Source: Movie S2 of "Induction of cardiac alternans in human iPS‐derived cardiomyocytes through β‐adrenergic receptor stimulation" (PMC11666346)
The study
The authors grow cardiomyocytes from human induced pluripotent stem cells (line 201B7) and test how stimulating their β-adrenergic receptors affects contraction and calcium, under different culture conditions.

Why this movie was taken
It is the "after" half of a before/after pair. Cells in a 96-well plate, beating spontaneously in ordinary air (about 0.04% CO2), were loaded with a calcium-sensitive dye (EarlyTox Cardiotoxicity Kit; green, brighter when calcium rises). Para-aminoblebbistatin (25 µM) was added to stop contractile movement. This recording was made 15 min after 1 µM isoproterenol, a β-adrenergic receptor agonist. Single panel, widefield fluorescence, 2X objective, GFP filter. Images were taken every 50 ms for 20 s; the file has 394 frames, some of them repeats, so the exact time per file frame is unsure. No clock or scale bar is visible. The circular area is probably one well, but no label says so.

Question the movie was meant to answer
How does the calcium signal behave over time in these cells after isoproterenol, and is it alike across the field?

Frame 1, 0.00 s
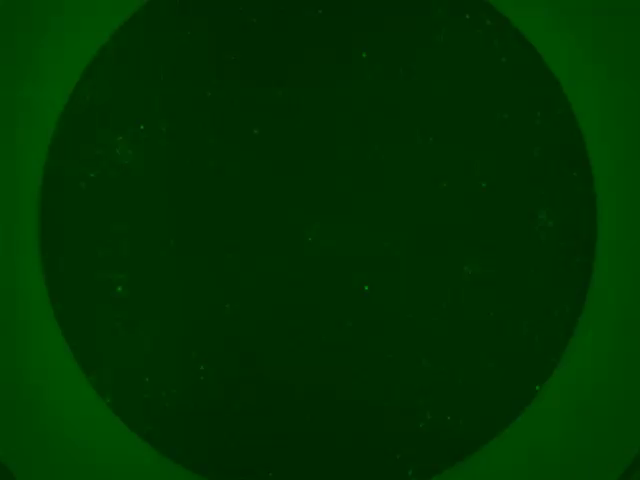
The cells here are human iPSC-derived cardiomyocytes, probably a sheet lining the floor of one well. In cardiomyocytes generally, each action potential opens L-type calcium channels, and the calcium that enters triggers further release from the sarcoplasmic reticulum through ryanodine receptors. SERCA and the sodium-calcium exchanger then clear it. Cells like these depolarise on their own, and gap junctions can carry the excitation from cell to cell, so a well-coupled sheet fires almost as one. Isoproterenol normally acts through cAMP and PKA to speed pacemaking, increase calcium entry and, where phospholamban is present, hasten reuptake. Para-aminoblebbistatin blocks myosin II, so brightness changes should report calcium rather than movement. The recording asks how fast and how uniformly the cells cycle calcium 15 min after the drug.

At this moment the dye is dim and nearly even across the circular area, which fits cells resting between transients with low cytosolic calcium. One frame cannot prove this, as there is no peak to compare it with. The few brighter specks and small clusters may be dye-rich, dying or calcium-loaded cells, or debris. The brighter surround is probably plate material or stray fluorescence, so I would not read it as high calcium.

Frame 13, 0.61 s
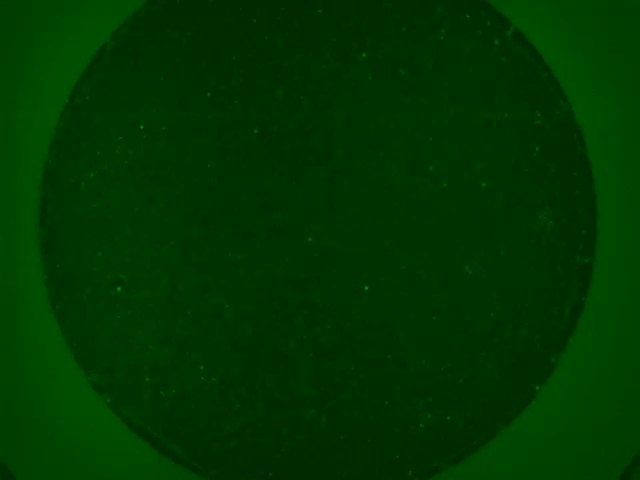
The cardiomyocytes fire one calcium transient, almost together, and have cleared most of it by now. The dye stays near rest until about 0.2 s, apart from a faint early rise on one side. It then jumps across the whole sheet within roughly 0.1 s and falls to about a quarter of its peak rise by 0.61 s. The surround does not brighten, so this is not a lamp flicker, and the earlier reading of resting cells holds.

The fast rise fits calcium entry triggering sarcoplasmic reticulum release, and the slower fall fits removal by SERCA and sodium-calcium exchange. The transient lasts about 0.29 s at half height. In the recording of apparently the same well before the drug it lasts about 0.64 s, so clearance is much quicker now. Isoproterenol, probably through phospholamban, could do this, but a faster beat also shortens transients.

The side that rose early is still nearly half raised at 0.61 s, so its cells recover late although they did not start late. At the peak, darker patches and a dim rim probably mark sparse or weakly responding cells. Several bright specks barely change, so they are probably debris or dead cells.

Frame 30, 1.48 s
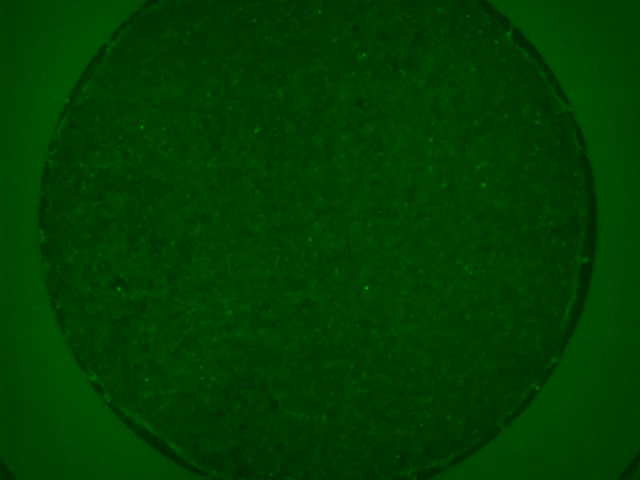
The cardiomyocytes finish clearing the first transient, rest, then fire a second one, so this is a repeating beat. The residual dye signal falls to baseline by roughly 0.8-0.9 s and stays flat until at least 1.32 s. At 1.42 s calcium is already rising on the side that seemed to lead the first beat, less so in the centre, and not yet on the opposite side. By 1.48 s the whole sheet is bright. The two upstrokes are about 1.2 s apart, near 50 beats per minute, though one interval is weak evidence of rate and repeated frames blur the timing.

The flat phase means SERCA and sodium-calcium exchange have time to restore low calcium before the next beat. Slow pacemaker depolarisation, which this dye does not report, is probably bringing the cells to threshold. The graded start suggests excitation arises near one side and crosses the sheet through gap junctions in under about 0.1 s.

The mottling probably reflects cell-to-cell differences in density, dye loading or calcium release. A thin bright edge now borders the dark rim, so that rim may be cell-free or shadowed rather than weakly responding cells.

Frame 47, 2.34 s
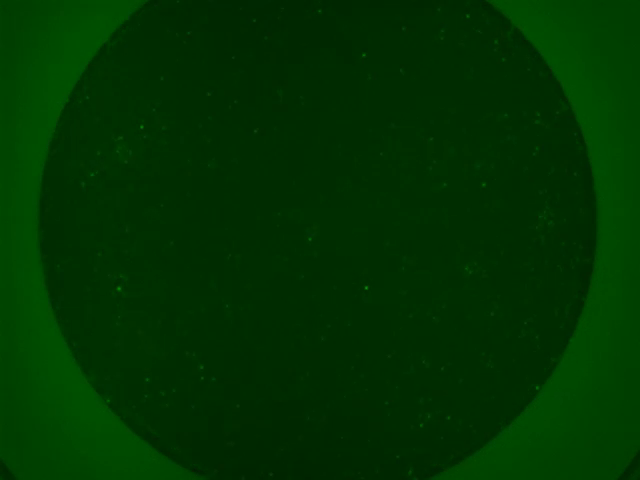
The cardiomyocytes complete their second calcium transient and return to rest. This transient is slightly smaller than the first, by roughly a tenth, and slightly longer, about 0.34 s against 0.29 s at half height. The sheet stays bright until at least 1.63 s, is about half recovered by 1.78 s, nearly dark by 1.93 s and low through 2.34 s, with no third beat yet. SERCA and sodium-calcium exchange are therefore probably balancing each beat's release and entry, since resting signal shows no obvious build-up.

Recovery is not uniform. At 1.78 s cells near the leading side still hold about three-quarters of their peak rise, while the centre and opposite side hold about two-fifths, and a faint glow lingers there at 1.93 s. Those cells began this beat first, so late firing does not explain it. They probably keep calcium entering longer or clear it more slowly.

Small clusters stand out at rest but merge into the sheet at the peak. They may be dye-rich or calcium-loaded cells that add little to the transient, or dead material. The thin bright edge fades with the beat, so it probably contains responding cells, while the dark rim beside it probably lacks them. Specks hold their positions, consistent with blocked contraction.

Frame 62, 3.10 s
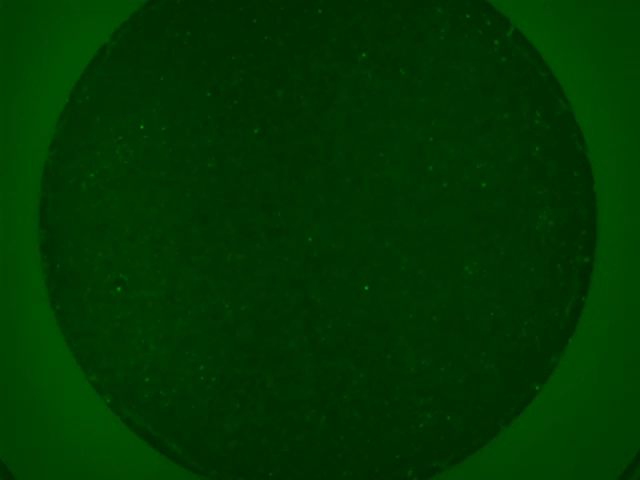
The cardiomyocytes rest until at least 2.65 s, then fire a third shared transient, as large and brief as the first. The two cycles so far are about 1.22 and 1.30 s, or 47-48 beats per minute on average.

This beat is caught partway through its rise. At 2.75 s calcium has reached about 70% of its peak rise on the leading side, half in the centre and a third on the opposite side, and the responding edge is clearer on the leading side. By 2.80 s all of it is near peak. That ordered gradient suggests excitation starts toward that side and spreads through gap junctions, crossing most of the sheet within about one 0.05 s frame. Over a well about 6 mm wide, that needs roughly 10 cm/s or more. Paced iPSC-cardiomyocyte monolayers elsewhere conduct at about 9-11 cm/s in one control line (PMC7844414) and 42-56 cm/s in others (PMC9239678), so the estimate is reasonable.

Signal falls slightly by 2.95 s and mostly by 3.10 s, yet the early side still holds about half of its peak rise then, twice the fraction elsewhere. Because this compares each region with its own peak, denser cells or heavier dye loading would not readily produce it. Slower SERCA uptake or a longer action potential there is more likely.

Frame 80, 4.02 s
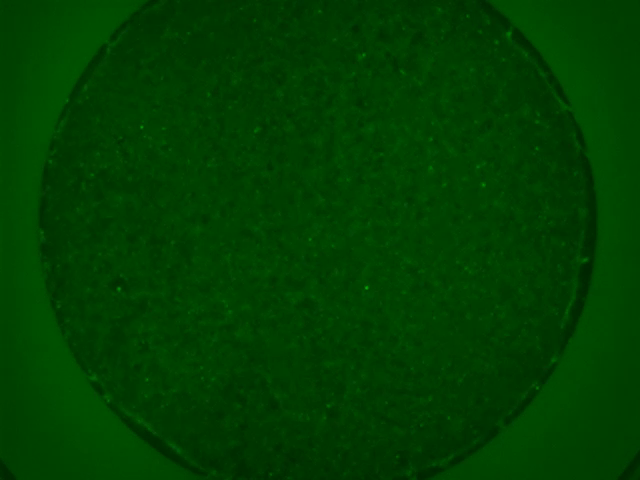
The cardiomyocytes finish clearing the third transient, rest, then fire a fourth. The dye is near baseline by 3.36 s and stays flat until at least 3.92 s. At 3.97 s the rise is again graded: about three-quarters complete on the leading side, half in the centre and a third on the opposite side. By 4.02 s the whole sheet is bright. The same region therefore leads again, which fits one dominant pacemaker at or near that side driving the coupled sheet.

Three cycles average about 1.25 s, or 48 beats per minute, running roughly 1.22, 1.30 and 1.22 s. The differences are only one or two frames, so they may or may not be real.

The resting phase is informative: no patch flares or spreads a wave between beats. In other cardiomyocytes, strong β-adrenergic drive can overload the sarcoplasmic reticulum and make ryanodine receptors leak, causing stray releases. None is visible here, though sparks within single cells would be missed at 2X.

The lingering glow on the leading side fades by about 3.36 s, so slower clearance there is brief and complete before the next beat.

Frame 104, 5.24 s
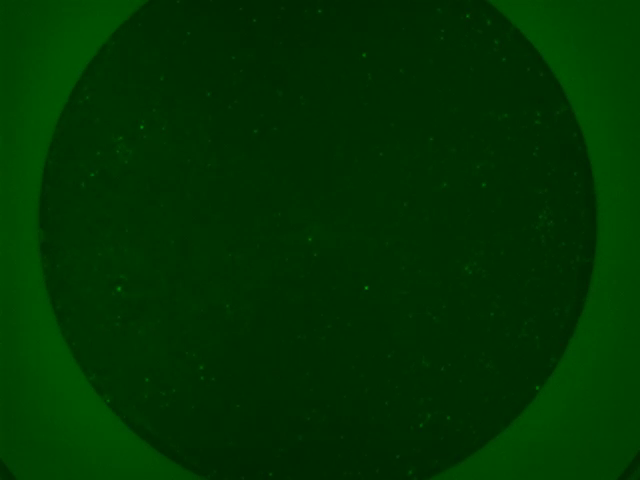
The cardiomyocytes clear their fourth calcium transient and rest, and a fifth is just beginning at 5.24 s. At that moment calcium is about a quarter of the way up on the leading side, barely raised in the centre and still at rest on the opposite side.

The fourth transient, like the second, is about a tenth smaller than the first and third but lasts longer, about 0.34 s against 0.29 s at half height. It still holds about 70% of its rise at 4.22 s, loses most of it by 4.43 s and is near baseline by 4.63 s. A lower but broader transient may mean that less calcium is released from the sarcoplasmic reticulum while action-potential calcium entry lasts longer. In heart cells generally, a smaller release inactivates L-type channels less. This dye cannot show that directly.

The average cycle stays near 1.25 s, or 48 beats per minute. In the recording of apparently the same well before isoproterenol the cells fire about every 3.3 s, or 18 beats per minute, so their pacemaking is markedly faster after the drug.

The leading side again recovers last, keeping about a third of its rise at 4.43 s when the rest is near a tenth. Resting clusters and specks remain fixed, with no stray release spreading from them.

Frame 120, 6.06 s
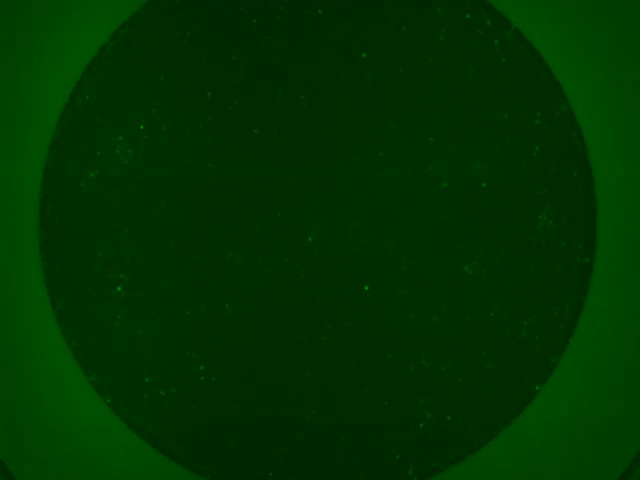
The cardiomyocytes fire their fifth shared calcium transient and clear it. The beat that began on the leading side at 5.24 s is bright throughout the sheet by 5.29 s. Four cycles average about 1.26 s, or 48 beats per minute, with no missed or extra beats. That again fits one dominant pacemaker region driving well-coupled cells.

This transient is tall and brief, like the first and third. Cytosolic calcium is already falling by 5.50 s, is about three-quarters cleared by 5.65 s and near baseline by 5.80 s. The second and fourth were about a tenth smaller and longer, so strong, short transients seem to alternate with weaker, longer ones. The cycle lengths alternate too: about 1.22 s after a strong beat and 1.30 s after a weak one. A longer transient may delay the next firing, and the longer rest may then let stores and ryanodine receptors recover for a stronger release.

The leading side still holds about half of its rise at 5.65 s, twice the fraction elsewhere, although it was not the brightest region at the peak. That weakens the idea of denser cells or heavier dye loading and favours a longer transient there. Through 6.06 s the sheet rests without stray calcium waves.

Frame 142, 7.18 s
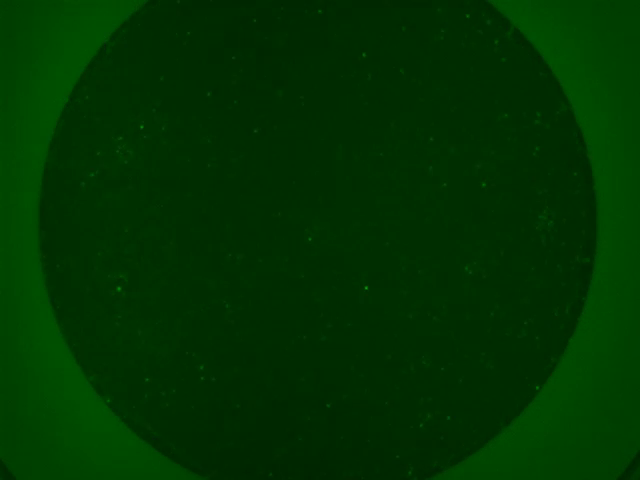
The cardiomyocytes fire and clear a sixth shared calcium transient, a weaker and longer one as the alternation predicts. The sheet rests through 6.41 s; at 6.46 s calcium is about a fifth of the way up on the leading side while the opposite side is still at rest, and by 6.51 s the whole sheet is bright. It is about half recovered by 6.82 s and near baseline from about 7.02 to 7.18 s. Its half-height duration is again about 0.34 s.

Five cycles average about 1.25 s, or 48 beats per minute, so the mean rate is neither speeding up nor slowing. Effects of isoproterenol have probably reached a steady state on this timescale, although seven seconds cannot show slower drift.

Recovery is uneven again. At 6.82 s the leading side still holds about three-quarters of its peak rise while the centre and opposite side hold about two-fifths. Starting first and finishing last, its cells have longer transients, through slower SERCA uptake or a longer action potential that prolongs calcium entry; calcium dye alone cannot separate these. In the recording before the drug the same region already has the longer transients, so isoproterenol did not create this difference.

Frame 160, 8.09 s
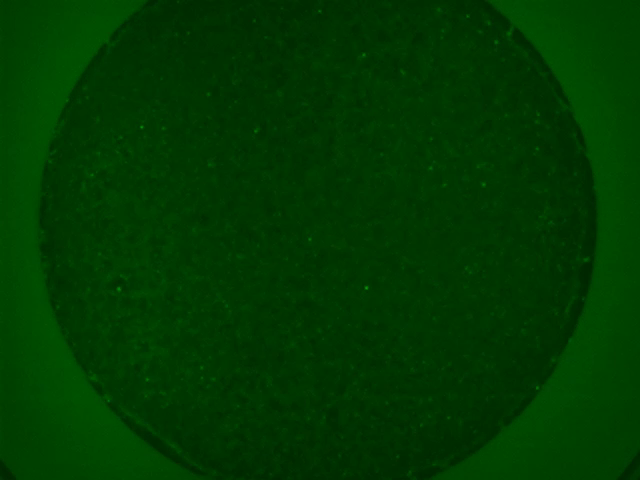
The cardiomyocytes rest, then fire a seventh shared calcium transient, a strong one, which is already half cleared by 8.09 s. Six cycles average about 1.26 s, or 48 beats per minute, so the mean pace remains steady. The cycle just ended, after the weaker sixth beat, was again a long one of about 1.30 s.

This beat is caught early. At 7.79 s calcium is about two-thirds of the way up on the leading side, under half in the centre and about a quarter on the opposite side. By 7.84 s the whole sheet is bright. The gradient has run in the same direction in each beat so far, which strengthens the case for a fixed origin at or near that side, with excitation spreading through gap junctions. A faster local rise alone would not readily produce an ordered gradient across the whole sheet.

At 8.09 s the leading side holds about three-quarters of its rise and the rest only about two-fifths. In intact heart muscle, early-activated cells often have longer action potentials; something similar may prolong calcium entry here. The late recovery is confined to a patch near that edge rather than graded across the sheet, though, so a local difference such as slower SERCA uptake also remains possible.

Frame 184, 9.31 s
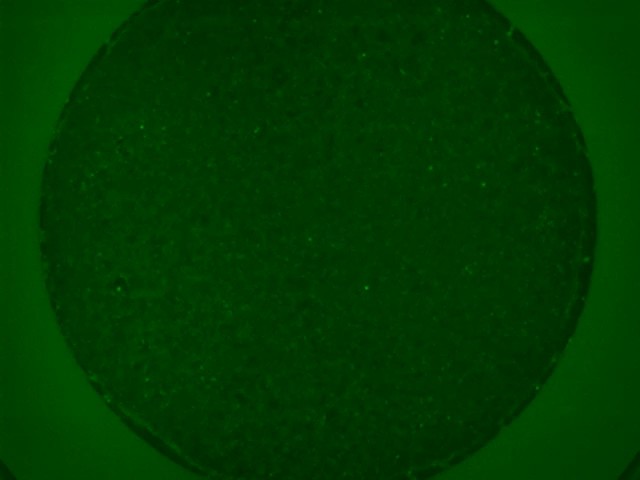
The cardiomyocytes finish their seventh calcium transient, rest, then fire an eighth that is already being cleared by 9.31 s. The sheet is near baseline by 8.35 s and quiet through 8.96 s. At 9.01 s the rise is graded again, about 80% complete on the leading side, half in the centre and 40% on the opposite side, and by 9.06 s all of it is bright. Seven cycles average about 1.25 s, still 48 beats per minute.

The beats alternate in strength. Odd-numbered transients rise about 10% higher and last about 0.29 s at half height; even-numbered ones, including this eighth, are lower and last about 0.34 s. Strong and weak beats fall in step nearly everywhere in the sheet. This resembles mild calcium alternans, just under the 10% cut-off used in rabbit atrial cells (PMC10209431). Incomplete recovery of release after each shorter, 1.22 s cycle could explain the weaker beat, although the pacemaker could also be imposing the uneven timing. The pre-drug recording, at its slow rate, shows no such alternation in peak height.

At 9.11 s calcium signal is strongest from the centre toward the side opposite the leading one, yet by 9.31 s the leading side is proportionally the highest. This crossover argues against uneven dye loading alone and favours regional differences in transient duration.

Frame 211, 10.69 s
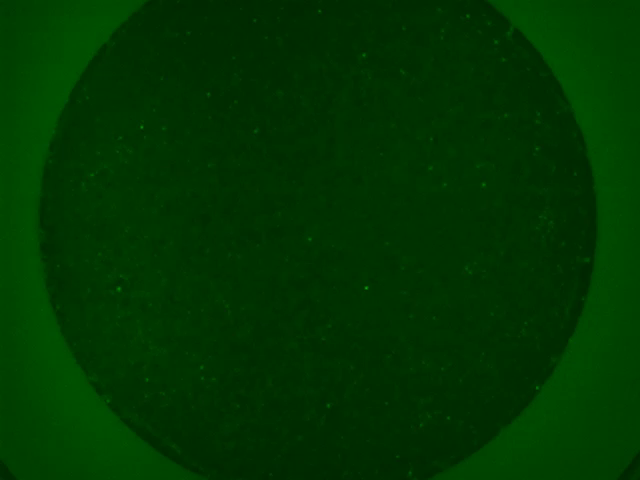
The cardiomyocytes clear their eighth calcium transient, rest, and fire a ninth, a strong one, that is mostly cleared by 10.69 s. The sheet is near baseline from about 9.62 to 10.18 s and bright throughout at 10.33 s. Eight cycles average about 1.26 s, so the mean pace holds near 48 beats per minute.

At 10.23 s calcium is about a third of the way up on the leading side, slightly raised in the centre and still at rest on the opposite side, so this beat again begins there. By 10.69 s that side holds about half of its rise and the rest about a fifth, so the late recovery repeats.

Each transient takes about 0.42-0.47 s to fall below a fifth of its height, leaving nearly two-thirds of the cycle at low calcium. Calcium removal as such therefore probably does not set the average rate; slow pacemaker depolarisation, perhaps through HCN current and sodium-calcium exchange, more likely does. Yet the cycle after each longer, weaker transient is about 0.08 s longer, more than the roughly 0.05 s difference in transient length. Recovery from the previous beat may therefore still nudge when the pacemaker reaches threshold.

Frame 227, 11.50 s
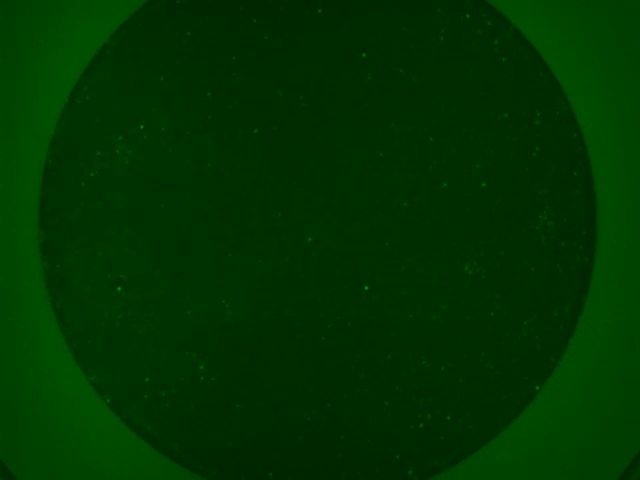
The cardiomyocytes finish clearing the ninth calcium transient, rest, and are starting a tenth at 11.50 s. The residual glow on the leading side is nearly gone by 10.84 s, and the sheet stays at baseline through 11.45 s. At 11.50 s calcium on that side is about a quarter of the way up, the centre is barely raised and the opposite side remains at rest.

The change is small but well above the resting fluctuation, it arrives when the next beat is due, and it lies in the region that has led every earlier beat. It follows the strong ninth beat by about 1.22 s, the shorter of the two alternating cycle lengths. The average pace still holds near 48 beats per minute. Repeated origin on one side fits a fixed dominant pacemaker region there or beyond the imaged edge, with gap junctions passing excitation onward.

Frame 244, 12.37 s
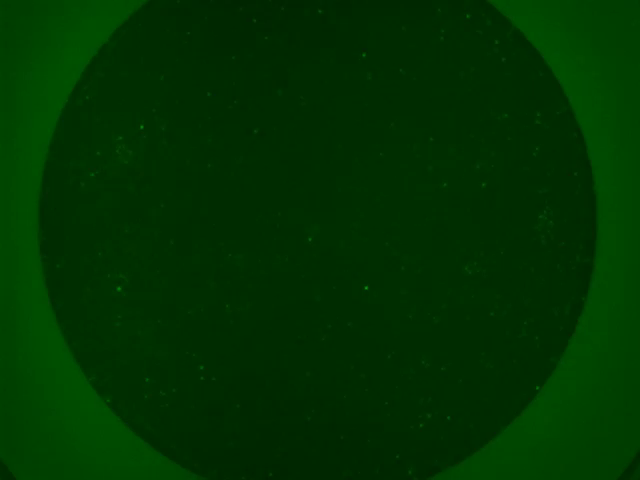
The cardiomyocytes complete a tenth shared calcium transient, weaker and longer again, and return to rest. The whole sheet is bright by 11.55 s. The leading side began only after 11.45 s, so excitation reached the opposite side within about 0.1 s. If the well is roughly 6 mm wide, that implies at least about 5-6 cm/s, and beats caught mid-rise suggest about twice that or more, consistent with gap-junction conduction.

Calcium falls modestly by 11.76 s, mostly by 11.91 s, and is near baseline from 12.06 s. Within this one beat, the leading side starts first, looks dimmer than the centre and opposite side at 11.65 s, yet still holds two-thirds of its rise at 11.91 s, when the rest is near a quarter. Its transient is therefore longer, and its dye change smaller. Weaker release with slower SERCA uptake could explain both, though fewer or less dye-loaded cells could also reduce the size.

Nine cycles average about 1.26 s, so pacing holds near 48 beats per minute, with the strong-weak order unbroken.

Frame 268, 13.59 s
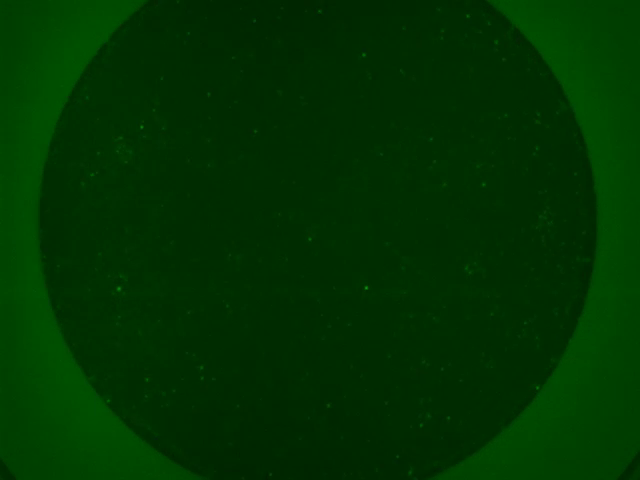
The cardiomyocytes fire an eleventh shared calcium transient, a strong one, clear it and are resting again by 13.59 s. At 12.77 s the rise is caught early: the leading side is more than halfway up, the centre about 40% and the opposite side about 20%. By 12.82 s the whole sheet is bright. This graded pattern fits excitation spreading across gap junctions from the leading side better than separate regions firing independently.

Ten cycles average about 1.26 s, so the dominant pacemaker still holds near 48 beats per minute, with no sign that it shifts its site.

Calcium is mostly cleared by 13.18 s and near baseline by 13.38 s. The late recovery repeats: at 13.13 s the leading side holds about 80% of its rise while the centre and opposite side hold under half. The peak height returns to that of the other odd beats, so the alternation continues. This transient looks wider than other strong ones, but near-repeated frames at its peak probably stretch it.

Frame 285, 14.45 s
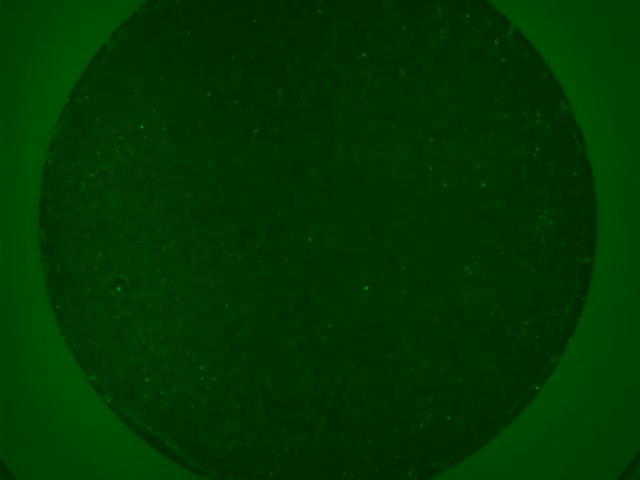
The cardiomyocytes rest, then fire a twelfth shared calcium transient, a weaker one, and clear most of it by 14.45 s. The sheet stays at baseline through 14.00 s. At 14.05 s the leading side is about 40% of the way up, the centre 20% and the opposite side barely raised, and by 14.10 s all of it is bright. Eleven cycles average about 1.26 s, so the dominant pacemaker still holds near 48 beats per minute.

The leading side began only after 14.00 s, so the crossing again took less than about 0.1 s, which fits gap-junction conduction at several centimetres per second or more over a 6 mm well.

Calcium has fallen by about a quarter at 14.30 s. By 14.45 s the centre and opposite side are down to about a fifth of their rise, whereas the leading side keeps about 60%. Starting first and finishing last within one beat again supports longer transients there.

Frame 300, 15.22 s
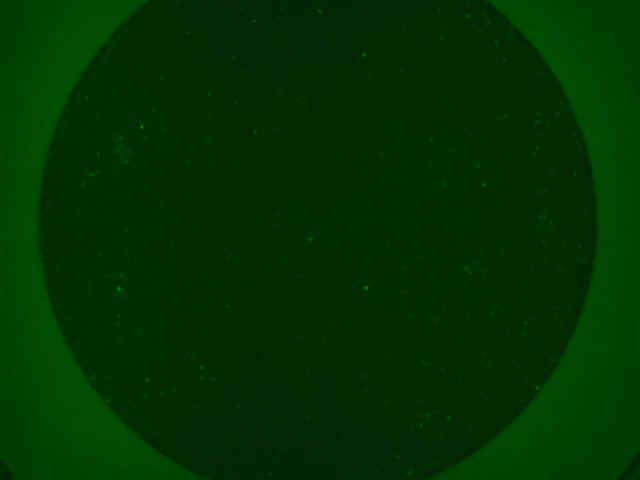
The cardiomyocytes finish clearing the twelfth calcium transient and then rest, with no thirteenth beat by 15.22 s. The leading side still holds a faint glow at 14.55 s, loses nearly all of it by 14.71 s and matches the rest of the sheet by 14.86 s. The opposite side had almost recovered at 14.45 s, so the lag is only about 0.1-0.2 s. Slower SERCA uptake or a longer action potential on the leading side could still explain it, but neither leaves calcium raised when the next beat is due.

The sheet then stays flat for at least 0.35 s. No late release follows on the slow-clearing side, where a delayed calcium wave might be expected if its stores were overloaded, although 2X imaging would miss small sparks. The silence also fits the steady rhythm: counting 1.25 s from the early upstroke at 14.05 s, the next should begin near 15.3 s.

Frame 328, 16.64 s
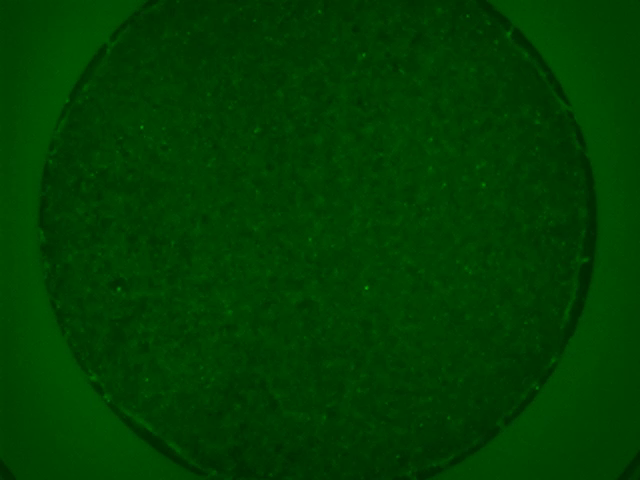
The cardiomyocytes fire a thirteenth shared calcium transient, clear it, rest, and fire a fourteenth by 16.64 s. Both upstrokes are caught partway. At 15.32 s the leading side is about 60% of the way up and the opposite side about 30%; at 16.59 s they are about 50% and 10%. The origin is therefore the same in both. Thirteen cycles average about 1.26 s, so the dominant pacemaker holds near 48 beats per minute with no visible drift.

Calcium is about half cleared at 15.67 s, when the leading side still holds about three-quarters of its rise, and near baseline by 15.93 s.

The thirteenth is a strong transient, as high as earlier odd beats. The fourteenth comes about 1.24 s after it and is still near its rise here, so its strength is not yet clear.

One small patch beside a fixed bright speck stays dark while its neighbours brighten in both beats. It is probably a gap or dead cells, and the surrounding sheet still responds, so it does not visibly block excitation.

